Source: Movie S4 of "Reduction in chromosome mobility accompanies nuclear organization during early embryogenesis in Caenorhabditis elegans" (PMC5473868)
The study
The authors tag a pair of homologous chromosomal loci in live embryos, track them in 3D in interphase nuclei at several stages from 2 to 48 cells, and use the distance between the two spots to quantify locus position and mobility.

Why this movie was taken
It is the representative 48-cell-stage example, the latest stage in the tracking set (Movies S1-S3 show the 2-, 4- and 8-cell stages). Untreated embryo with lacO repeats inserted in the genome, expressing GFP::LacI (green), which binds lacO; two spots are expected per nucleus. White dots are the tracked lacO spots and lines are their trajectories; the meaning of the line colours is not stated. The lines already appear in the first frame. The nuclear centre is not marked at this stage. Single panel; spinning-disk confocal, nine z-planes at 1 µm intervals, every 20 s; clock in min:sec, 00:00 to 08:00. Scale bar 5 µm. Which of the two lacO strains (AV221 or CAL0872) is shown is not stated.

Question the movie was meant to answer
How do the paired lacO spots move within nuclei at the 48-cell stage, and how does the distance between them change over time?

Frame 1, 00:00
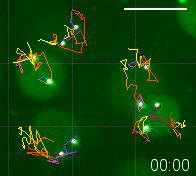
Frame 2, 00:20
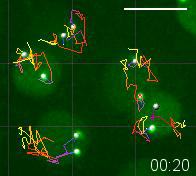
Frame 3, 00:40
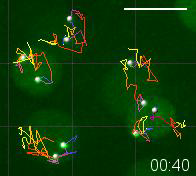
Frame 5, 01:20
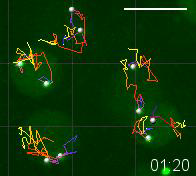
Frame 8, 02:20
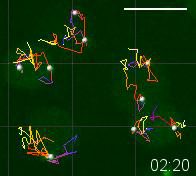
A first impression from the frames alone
The homologue pair follows the nuclear rim and its axis turns in step, like a rigid in-plane roll with reversals. Using the 00:00 LacI haze centre as a fixed reference, the pair's midpoint stays about 1.6-2.4 µm from the centre of a roughly 4.4 µm nucleus. It travels around the lower rim by roughly 115° between 00:00 and 03:40, about 30° per minute. Over the same time the line joining the loci turns the same way by a similar or larger amount. The two angles also back up together: both reverse at 00:20 and at 01:40. Independent jostling would not be expected to couple position around the rim with axis orientation, but rotation of the nucleus, or of a chromatin block holding both loci, would. After 03:40 the pair crosses the nuclear interior in projection, which could mean the rotation axis tilted. The notes proposed rotation but did not test this coupling. Angles are hand estimates, and the nucleus itself drifts by about half a micrometre.

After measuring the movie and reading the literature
A worm embryo nucleus may rock while drifting
In one of five nuclei tracked in a 48-cell worm embryo, two tagged chromosome sites swing around the edge together for about two and a half minutes, with two brief reversals, as expected if the nucleus or a large part of its contents turns, although no marker shows the nuclear envelope turning.

What cannot be settled comes first: there is no envelope landmark, third locus or depth in this file, so turning of the nucleus itself is inferred, and its cause is untested. The pattern is seen in one of the two 48-cell nuclei whose centre could be fitted, over eleven steps.

The first reader measured angles about a fixed centre. Fitting the haze frame by frame shows the nucleus drifting about 1.4 µm leftward between 00:00 and 03:40, with jumps up to 0.8 µm; a synthetic nucleus under the same overlay was tracked without bias. About 30% of the fixed-centre sweep is drift. The corrected sweep is 76° and is over by 02:40.

The coupling survives. Rim position and pair orientation change together (r = 0.81), including both reversals, and one rotation per step explains 78% of the motion, against 33% for independent loci. Two points on a flat circle would be coupled in any case, so the reader's argument is unsafe as stated, but in projected 3D simulations this effect is weak. A chromatin block that moves without turning often makes the two loci step together, so that measure is not decisive, but it rarely reproduces the rim-axis coupling (0.1-0.3%). These rates do not allow for the nucleus and window having been picked by eye.

The motion is not a rigid in-plane roll. Projected separation falls from about 1.1 to 0.16 µm at 02:20, by tilt in depth or real approach.

The turns also follow sideways jumps of the nucleus (r = -0.73, p = 0.011), but not its vertical shifts, and not in the upper-left nucleus; two other nuclei show similar centre-free correlations of differing sign. I treat this link as tentative.

Elsewhere support is thin. Step coupling appears in none of the three other movies and does not show after 03:40 by the available test. In the 8-cell movie S3 both loci turn about 90° around the marked centre in eight minutes, unlikely for independent steps, but without step agreement.

The source paper names nuclear rotation and migration as effects its distance measure excludes; I found no angle, rate or reversal in Figures 1-3, Fig S4 or the captions. Searches listed no measurement in early worm embryos.

Conclusion: turning of the nucleus or a large part of its contents, about 65% likely for frames 1-9; one new case of a known kind.

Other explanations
1. Chromatin moving inside a non-rotating nucleus, about 20%. If it translates without turning, co-rotation of the loci is common (a~b r >= 0.76 in 4-59% of runs), but rim-axis r >= 0.81 is rare (0.1-0.3%). A chromatin block that itself turns inside a still envelope is not excluded by anything here. The loci also co-move in the lab frame in frames 12-25 (x r = 0.81, y 0.91; nuclear motion not subtracted).

2. Chance, helped by choosing one nucleus and window, about 10%. Centre-free axis-versus-mid-point correlations also reach nominal significance in 2 of the 4 other S4 nuclei (upper-middle x r = -0.62, y r = 0.69; right-upper x r = 0.85), so one such correlation is weak evidence.

3. Drift misread as rotation, about 3% as the whole cause. It accounts for about 30% of the fixed-centre sweep, but cannot turn the axis.

4. Chord geometry, about 2%. Two points on a flat circle are always coupled, so the reader's premise is unsafe, but in projected 3D simulations mean rim-axis r is 0.0-0.15.

5. Whole-embryo or stage sliding: other nuclei do not share the x-steps (r -0.12 to 0.23), though three share some y motion (r 0.47-0.55). Unlikely; turning of this one cell is not excluded.

6. Tracking swaps in frames 7-8: the result holds without the frame-8 steps (r = 0.80).

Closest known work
PMC5473868 (source, opened) is the nearest: it expects rotation and migration of these same nuclei and designs around them. New here: an estimate of one turn (76° in 2 min 40 s with two reversals) and a 90° turn in S3.

PMC13224763 (review, opened, keyword passages only): C. elegans hyp7 nuclei migrate at about 1 µm/min with brief dynein-driven backward steps; same organism and back-and-forth movement, later stage; the passages returned did not mention nuclear rotation. It cites Fridolfsson and Starr 2010 (PMC2953438), which I tried to open but is not in the open collection, so that paper remains unchecked.

PMC11194556 (opened, keyword passages only): whole-cell rotation of the dividing AB cell in C. elegans; dividing cells, not interphase nuclei.

Not opened, search openings only: PMC4457028 (homologous loci keep a constant distance in Arabidopsis; no rotation stated) and PMC3972233 (oscillating nuclei in glioma cells). Nuclear rotation in cultured cells is recalled, not opened. All ten searches were used; none listed a measurement of interphase nuclear rotation in early C. elegans embryos.

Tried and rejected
Fixed-centre analysis: inflates the sweep. Pure rolling without slip: 76° x 2.17 µm = 2.9 µm of arc against 1.4 µm of shift. Non-rotating chromatin block as null: rejected on rim-axis coupling, but it removed a~b co-rotation as decisive evidence.

Went against the reading: upper-left nucleus rim-axis r = 0.03, a~b r = -0.15, rigid rotation explains 40%; S1, S2, S3 no step coupling, S2 a~b r = -0.82 (a poor test, one locus lies near the centre), S3 a~b r = -0.12; S3 60 s and 80 s increments r = 0.26 and 0.30 only; frames 12-25 axis versus mid-point x-step r = -0.07, y r = -0.29 (no centre there); frames 9-12 rigid rotation explains 23%; link to drift absent in y and in the upper-left nucleus, and centre-free correlations of either sign in two other nuclei.

S3 net turn by independent random steps: 0.003% with uncorrelated steps, 0.1%, 0.8% and 3% if steps persist (rho 0.3, 0.5, 0.7); measured lag-1 autocorrelations are 0.06 and -0.30. Cumulative angles agree (r = 0.95), but two trends always correlate, so that number is weak.

